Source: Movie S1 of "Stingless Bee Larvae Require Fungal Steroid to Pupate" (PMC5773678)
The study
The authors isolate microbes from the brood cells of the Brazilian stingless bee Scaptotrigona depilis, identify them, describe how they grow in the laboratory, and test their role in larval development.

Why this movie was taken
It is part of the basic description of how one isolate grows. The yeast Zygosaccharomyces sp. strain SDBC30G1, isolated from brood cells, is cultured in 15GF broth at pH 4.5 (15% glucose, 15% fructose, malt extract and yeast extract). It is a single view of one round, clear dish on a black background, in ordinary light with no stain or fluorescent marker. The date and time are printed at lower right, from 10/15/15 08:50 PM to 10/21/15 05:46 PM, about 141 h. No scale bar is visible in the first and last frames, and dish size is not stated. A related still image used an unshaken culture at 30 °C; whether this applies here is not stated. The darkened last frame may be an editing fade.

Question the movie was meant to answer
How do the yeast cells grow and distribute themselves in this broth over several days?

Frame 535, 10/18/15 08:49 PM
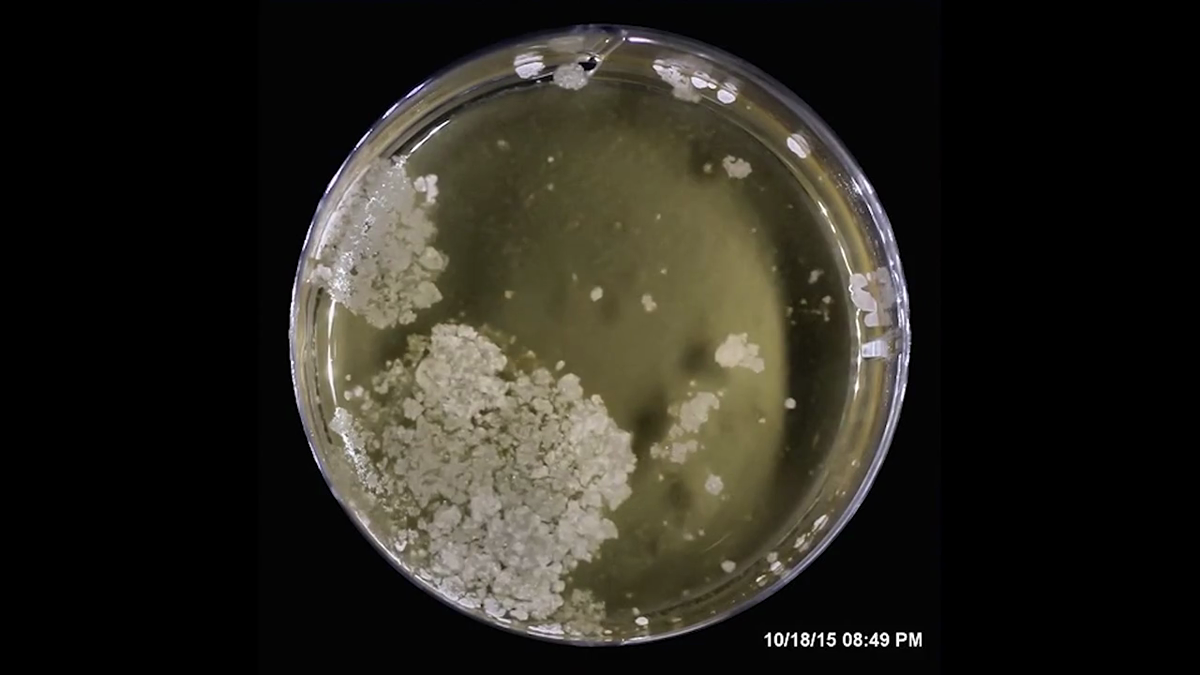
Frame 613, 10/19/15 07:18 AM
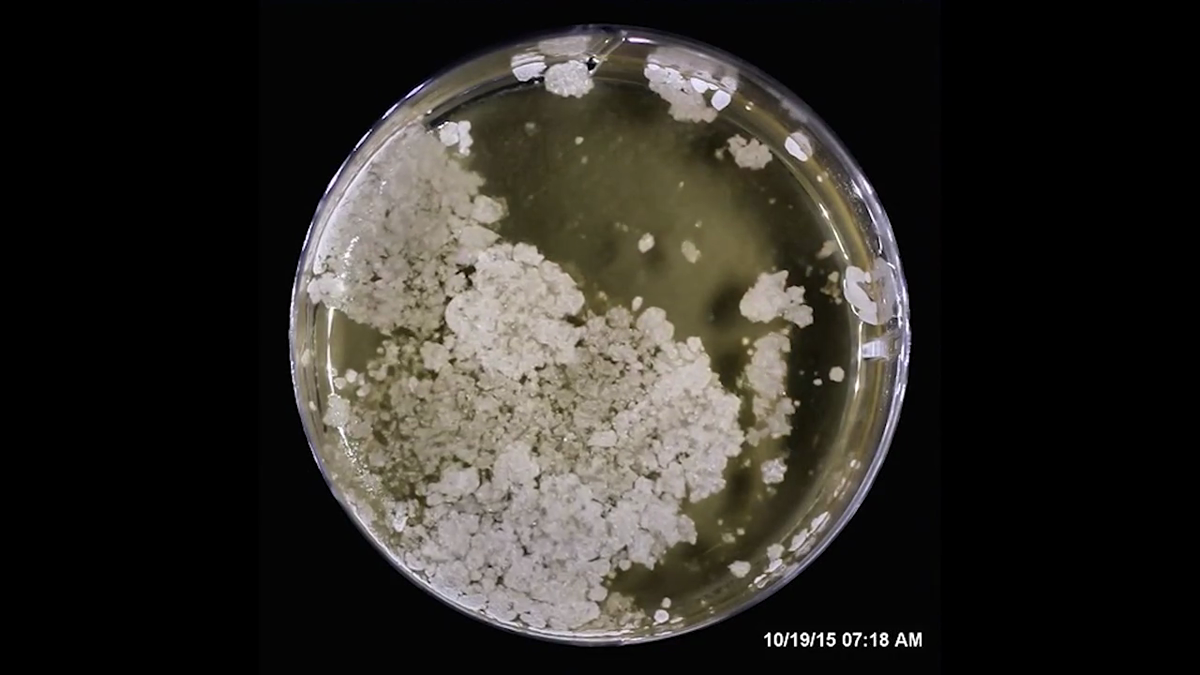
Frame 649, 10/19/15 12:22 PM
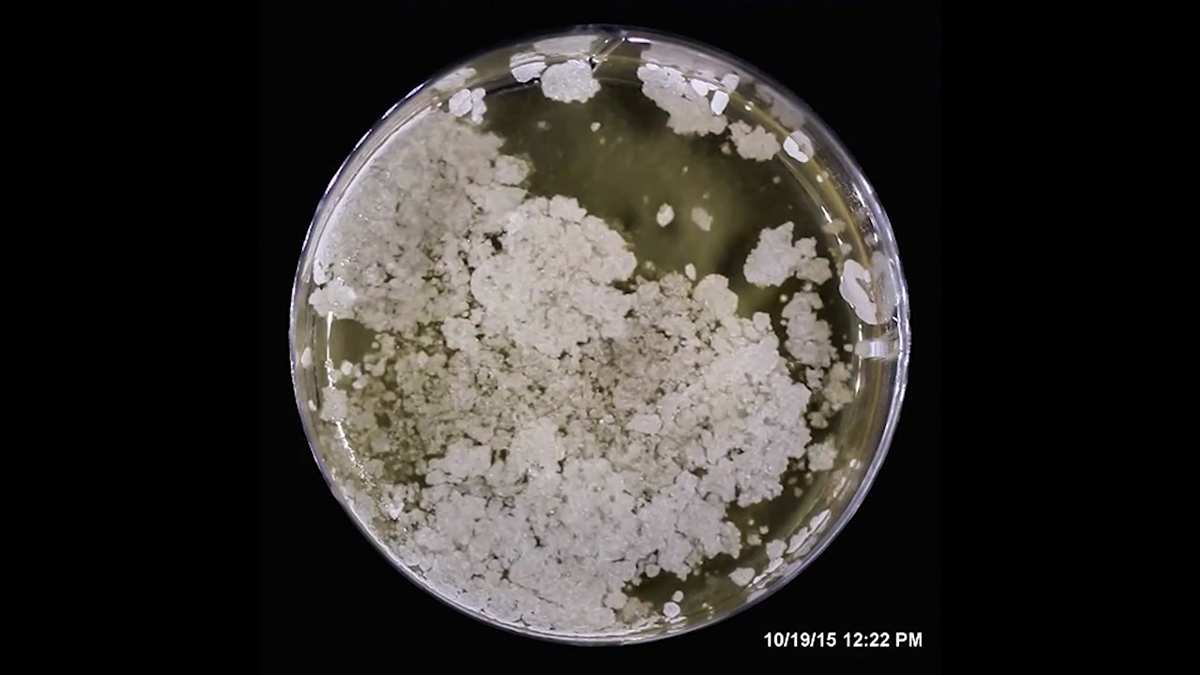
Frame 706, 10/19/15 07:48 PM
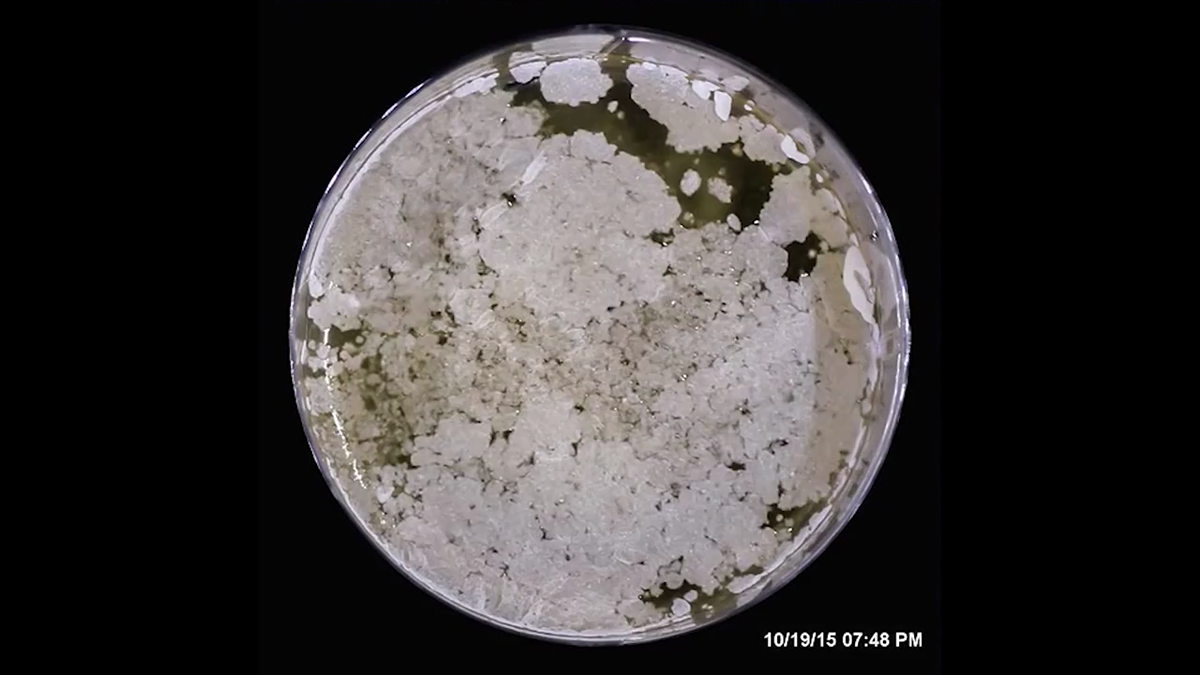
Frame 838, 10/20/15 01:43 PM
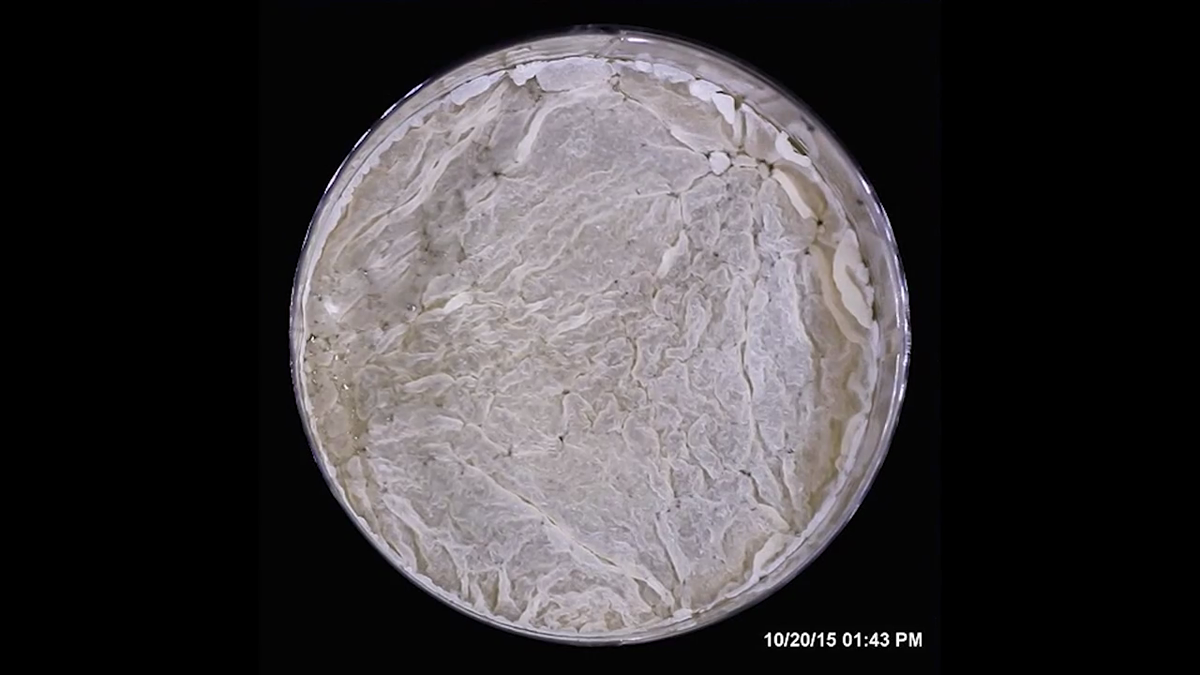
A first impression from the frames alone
Film texture before confluence seems to predict where the film later folds. Seen: the raft is a mosaic. One compact, pale, finely textured lobe (clear by frames 569-649) sits beside a browner, coarser granular belt that stays distinct through frame 706. When folding starts (frames 748-808), tangled folds fill the granular belt, while much of the lobe stays smoother. Part of it remains the least wrinkled island to about frame 1012, although a long ridge crosses it. The notes explain folding by confinement alone, which does not predict this difference inside one sheet. Inference: the domains may differ in stiffness, thickness, wetness or growth rate. The lobe could descend from one founder clump, perhaps a more adhesive or more pseudohyphal variant, or it could simply have emerged into air earlier.

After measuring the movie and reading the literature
Yeast film's early patches barely predict final folds
In one dish, smooth and grainy patches of a floating yeast film keep their difference through early folding but nearly lose it by the end, while the direction of the final folds follows the direction in which the film was spreading least as it closed over.

This is one dish, with one lobe and one belt, so nothing here is replicated. The stronger part of the first reader's claim came out negative: over the whole film, texture before confluence does not predict the final folds. At the same material points, with wall distance controlled, early roughness predicts roughness at frame 807 (r about 0.65) but not at 1011 (0.04; only 3 of 15 variants narrowly exceed a rotation null). The same measures link 957 to 1011 at about 0.9, so the method can see a persistent pattern. The lobe and belt end with equal relief, and the smoothest spot from frame 897 is in the southern patch, not the lobe.

The weaker part holds. The film is a mosaic built from clumps; the pale lobe is distinct by eye from frame 439 and was tracked from 633 to 1011. It is smoother than the belt during early folding (ridge cover 0.161 vs 0.271 at 807). Some of the belt's early roughness is simply old clump relief. At the end the lobe's folds are more aligned (0.43 vs 0.20).

Fold direction has a better predictor. The axis along which the film spread least during 687-747, as open water closed, lies within 20 degrees of the final fold normal in 65 of 78 blocks, against 35 of 78 for the wall direction, and in all five patches by median. It also holds at 895 points with no aligned texture yet at 747. Three limits apply. The earlier window 633-687 does poorly (39 of 78). Only 39% of points were actually shortening, so calling this compression is inference. Some marginal folds were already present by 719, and folding itself changes projected area.

This does not explain the aligned lobe versus the tangled belt: before folding the lobe's spreading was less directional than the belt's (0.035 vs 0.057). A lasting difference in thickness or stiffness, or late loss of a free edge, remains possible and untested. A clonal variant has no support: the lobe's expansion before closure matches other raft patches.

The source paper reports floating pellicles and shows a wrinkled end state in Fig. 3d, without history. Vibrio cholerae pellicles already show founding-colony heterogeneity, pinned ridges and preserved memory, and one yeast species can make granular or wrinkled films. What remains is a modest yeast case in one dish.

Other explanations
1. Lasting patch difference in thickness or stiffness sets fold style. For: lobe paler and more compact; its folds more aligned; pre-fold anisotropy cannot account for that; seam memory survives in the belt (0.15). Against: relief converges; early roughness predicts neither final relief nor final alignment (partial -0.07, null -0.20 to 0.21); same final fine scale, 20.4 vs 20.5 px. About 30% for the style difference; needs direct sampling, which cannot be done here.
2. Clonal variant forms the lobe. For: one continuous patch from a clump at 439. Against: no test of heredity is possible here; projected growth 633-741 is like other raft patches (lobe 0.69 to 1.24; belt 0.74-1.22; south 0.68-1.21; east 0.67-1.20). About 5%.
3. Earlier emergence into air, or later loss of a free edge. For: the lobe bordered the last open water. Against: coverage map shows the lobe's site is not covered first. Untested inference; about 20% for the delay in folding.
4. Wall distance or direction alone. For: wall distance vs roughness 0.55 at 807, 0.25 at 1011. Against: radial direction right in 35 of 78 blocks versus 65 of 78.
5. Artefact. Mostly excluded by rim stability, tracking closure and 957-1011 controls. The right rim region shows about 6 px apparent shift from frame 959 while the lower-left does not; I attribute it to film covering the wall (inference). Oblique lighting may bias which folds show.

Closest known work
Nearest: PMC8157956 (opened, passages), Vibrio cholerae pellicles. Same: founding microcolonies fuse, the sheet wrinkles, initial heterogeneity shapes wrinkling, microcolony boundaries pin ridges in the low-density mode, domains of aligned wrinkles occur in another mode, microstructure memory is preserved. Differs: bacterium, microscopic tagged colonies. Left as new: in a Zygosaccharomyces film, relief memory tracked by eye-scale patches mostly fades, and fold direction matches the preceding slow-spreading axis (1 dish).
PMC6167421 (opened, passages): flor yeast films of one species can be smooth, granular or wrinkled, and grow from islands; no tracking.
PMC4830823 (opened, passages): floating yeast aggregates build a film; no fold mechanics in passages read.
PMC5863959 (opened, passages): simulated bacterial wrinkles set by local cell death and stiffness; not testable here.
PMC9561665 (abstract only): matrix proteins and V. cholerae pellicle folding.

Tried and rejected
Early texture predicts final fold amount (rejected) or alignment (rejected). Old seams become later fold valleys (rejected in general: at 1011 seam pixels are raised in lobe, south, east, about zero in nw, slightly low only in belt). Lobe grows faster (not seen). Lobe uniquely smooth (no: south). Pre-fold strain anisotropy explains combed vs tangled style (rejected; this was in my first draft's favoured account). Fold direction forecast from the 633-687 window (weak, 39 of 78 blocks). Wall direction sufficient (35 of 78). First ridge code failed on a library argument, rewritten.

